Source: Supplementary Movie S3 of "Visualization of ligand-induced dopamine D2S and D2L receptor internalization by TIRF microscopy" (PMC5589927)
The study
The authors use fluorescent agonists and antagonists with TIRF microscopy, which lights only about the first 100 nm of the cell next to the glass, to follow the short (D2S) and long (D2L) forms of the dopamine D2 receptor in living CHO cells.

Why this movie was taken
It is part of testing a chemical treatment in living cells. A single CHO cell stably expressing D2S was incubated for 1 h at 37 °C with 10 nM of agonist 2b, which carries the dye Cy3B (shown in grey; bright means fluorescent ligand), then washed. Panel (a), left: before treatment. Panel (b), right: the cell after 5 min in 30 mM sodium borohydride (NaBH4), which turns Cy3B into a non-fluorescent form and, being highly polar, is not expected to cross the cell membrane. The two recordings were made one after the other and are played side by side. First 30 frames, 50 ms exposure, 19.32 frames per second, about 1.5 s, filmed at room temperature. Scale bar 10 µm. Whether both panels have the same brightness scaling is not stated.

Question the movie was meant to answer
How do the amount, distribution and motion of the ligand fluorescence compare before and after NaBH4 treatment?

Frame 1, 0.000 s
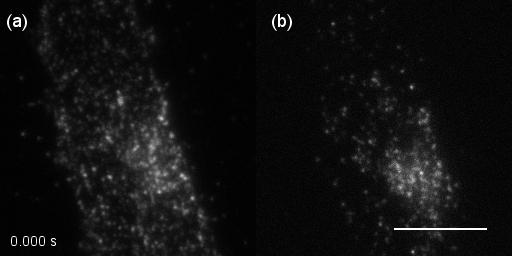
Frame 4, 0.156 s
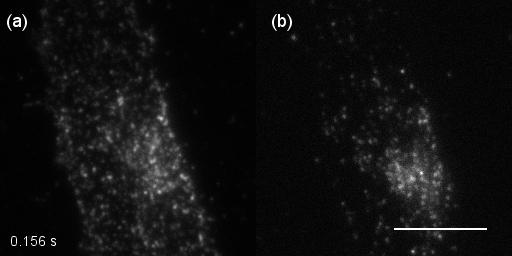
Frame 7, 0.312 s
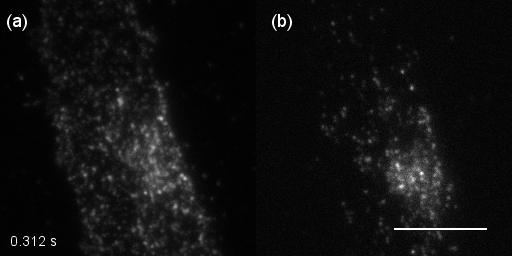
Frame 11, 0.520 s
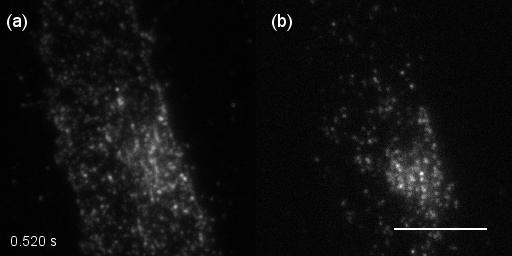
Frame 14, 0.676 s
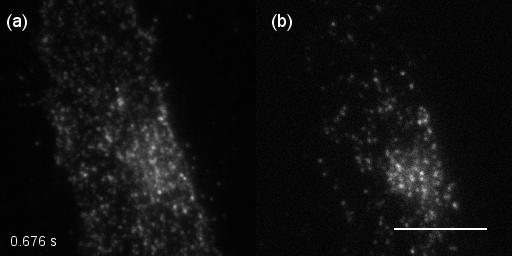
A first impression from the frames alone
Bare glass gives an internal control: exposed dye is almost cleared, yet many outlying puncta in the footprint survive. Seen: spots on bare glass fall from roughly eleven per frame before NaBH4 to about one after it. The outer footprint keeps a larger share of its puncta, up to about half, all the way through the recording. Inference: if ligand on glass and ligand on receptors are reduced equally well, failed reduction alone leaves too little signal to explain the outlying survivors. Part of the protected pool would then be scattered beneath the outer membrane and not only in the central cluster. The treated panel seems to be shown with more gain, which inflates its counts on glass and cell alike, so the contrast between the two is safer than either count. Ligand washing off the glass, or receptor-bound dye being shielded in the binding pocket or in the narrow cleft under the cell, could also produce it.

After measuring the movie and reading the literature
Scattered dots stay lit after surface dye switch-off
In the one treated cell shown, a chemical meant to switch off dye outside the cell nearly emptied the bare glass but left dozens of dots lit away from the main cluster; the paper's controls suggest most are receptors already inside the cell, but the glass spots cannot prove it.

First, the limits. The claim needs a mock wash, a cold-labelled 2b cell given NaBH4, and an endosome marker; none exists in the paper's material I saw. There is one treated cell (1 of 1), with unknown display scaling.

Agonist-occupied D2S receptors are taken into CHO cells. Borohydride should switch off dye that remains outside. The first reader proposed bare glass as an internal control: glass dye almost vanishes while outlying puncta persist, so the protected pool extends beyond the central cluster.

The observation largely holds. Glass spots fall from about 10-11 to 1-1.6 per frame, and outer puncta from 211 to 98 at equal thresholds. Survivors are steady over 30 frames. But 'up to half' is inflated by display gain in (b) and crowding in (a). Gain-matched, roughly 0.3-0.4 remain by count and 0.2-0.3 by summed brightness.

The control is weak. About 40% of bright glass-spot detections in (a) are gone ten frames away, in either time direction, against 5% in the cell, yet their number does not fall. Movie S2 repeats this; Movie S1 does not clearly. Ligand exchange, and so washing, could explain much of the loss. Of about eight persistent glass spots none remained, which still permits 31% survival.

Other clues within the movie also fail to decide. Haze between puncta nearly disappears, but random loss of 80-85% of simulated spots removes it too and gives similar counts. Survivors seem sparser far from the core, but not significantly (p 0.10-0.29). They are slower than antagonist-labelled receptors in Movie S1 (0.016 against 0.074 µm2/s), but only weakly slower than the same cell's outer spots before treatment and no different from untreated agonist spots in Movie S2.

What favours internalisation is the paper's own control. Antagonist-labelled cells keep 0.4-1.9% of fluorescence after NaBH4, D2S-2b cells 32.9%, and Fig 4a shows an antagonist cell cleared beneath its footprint. Ordinary surface dye is therefore normally reduced, even under the cell. I infer that most outlying survivors are internal (about 72%). Agonist-specific shielding, for example in open pits, is the main untested rival (17%).

The paper already assigns surviving 2b puncta to intracellular compartments, and Fig 4a shows these very puncta. New here is only the outer/central split, and a caution that glass spots turn over and make a poor control. The finding is real, ordinary and mostly in print.

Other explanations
1) Uniform incomplete reduction, exaggerated by gain and crowding. About 8%. FOR: simulated 700 spots thinned to 15-20% give mean ratio 0.14-0.18 and count ratio 0.29-0.31, near the gain-2 values (0.16 and about 0.38), and the between-spot floor disappears too. So loss of haze (25th percentile 10.7 to 1.4 grey levels) does not discriminate, nor does the spatial fall-off. AGAINST: antagonist cells keep only about 1%; glass peak brightness keeps 3-6%, with the caveat in 3.
2) Agonist-bound surface dye shielded in the pocket, in pits still open to the surface, or in the cleft. About 17%. FOR: no 2b surface-only control; pits would also look slow and punctate. AGAINST: 1a is cleared beneath its cell, against general cleft shielding; NaBH4 is small (inference).
3) Glass loss by washing or exchange rather than reduction. Probably contributes (about 60%); compatible with the best explanation. FOR: in (a) 33-35% of bright glass-spot detections are gone at 5 frames and 39-44% at 10, in both time directions, against 3-5% in the footprint, with no fall in number; NaBH4 is followed by a wash and fresh buffer. AGAINST: about 8 glass spots in (a) were persistent and none in (b); Movie S1 does not show it clearly.
4) Photobleaching by the first recording. 5-8% loss over 30 frames; total exposure unknown. Minor, about 3%.

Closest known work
Nearest: PMC5589927 (the source, opened): same cell, same conclusion that resistant puncta are internal. Left as new: the outer/central split and the glass comparison, plus the caution that glass spots turn over.
PMC5018964 (same group, passages opened): same TIRF system with D2L; ligand on glass described as stationary, surface D about 0.08-0.11 µm2/s, like my S1 value. Differs: many glass spots here are transient.
PMC11599839 (passages opened): impermeant MESNA strips dye from surface GPCRs and leaves internal pools; same logic, different chemistry and receptors.
PMC5491503 (passages opened): D2 puncta in dopamine neurons can be surface clusters; a caution, different cell type.
PMC3735488, PMC4146516 (search results only, not opened): D2 internalisation in cell lines.

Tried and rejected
Glass as a decisive internal control: about 8 persistent glass spots in (a) (occupancy 0.6 or more), several beside a filopodium, 0 in (b); 0 of 8 still allows 31% survival, overlapping gain-matched outer retention. Loss of between-spot haze as proof of clearing under the cell: rejected after simulation, though the simulation lacks out-of-focus light: observed floor/mean is 0.58 before and 0.24 after, against 0.13 and 0 for 700 simulated spots, so neither model is fitted well. Spatial fall-off: not significant. Slow motion as proof of internalisation: survivors do not differ from untreated S2 spots. 'Half survive': inflated by gain and crowding. Spliced or frozen frames: none, frame differences steady. Fate test in Movie S1 is less sensitive because its glass noise is higher (0.98).

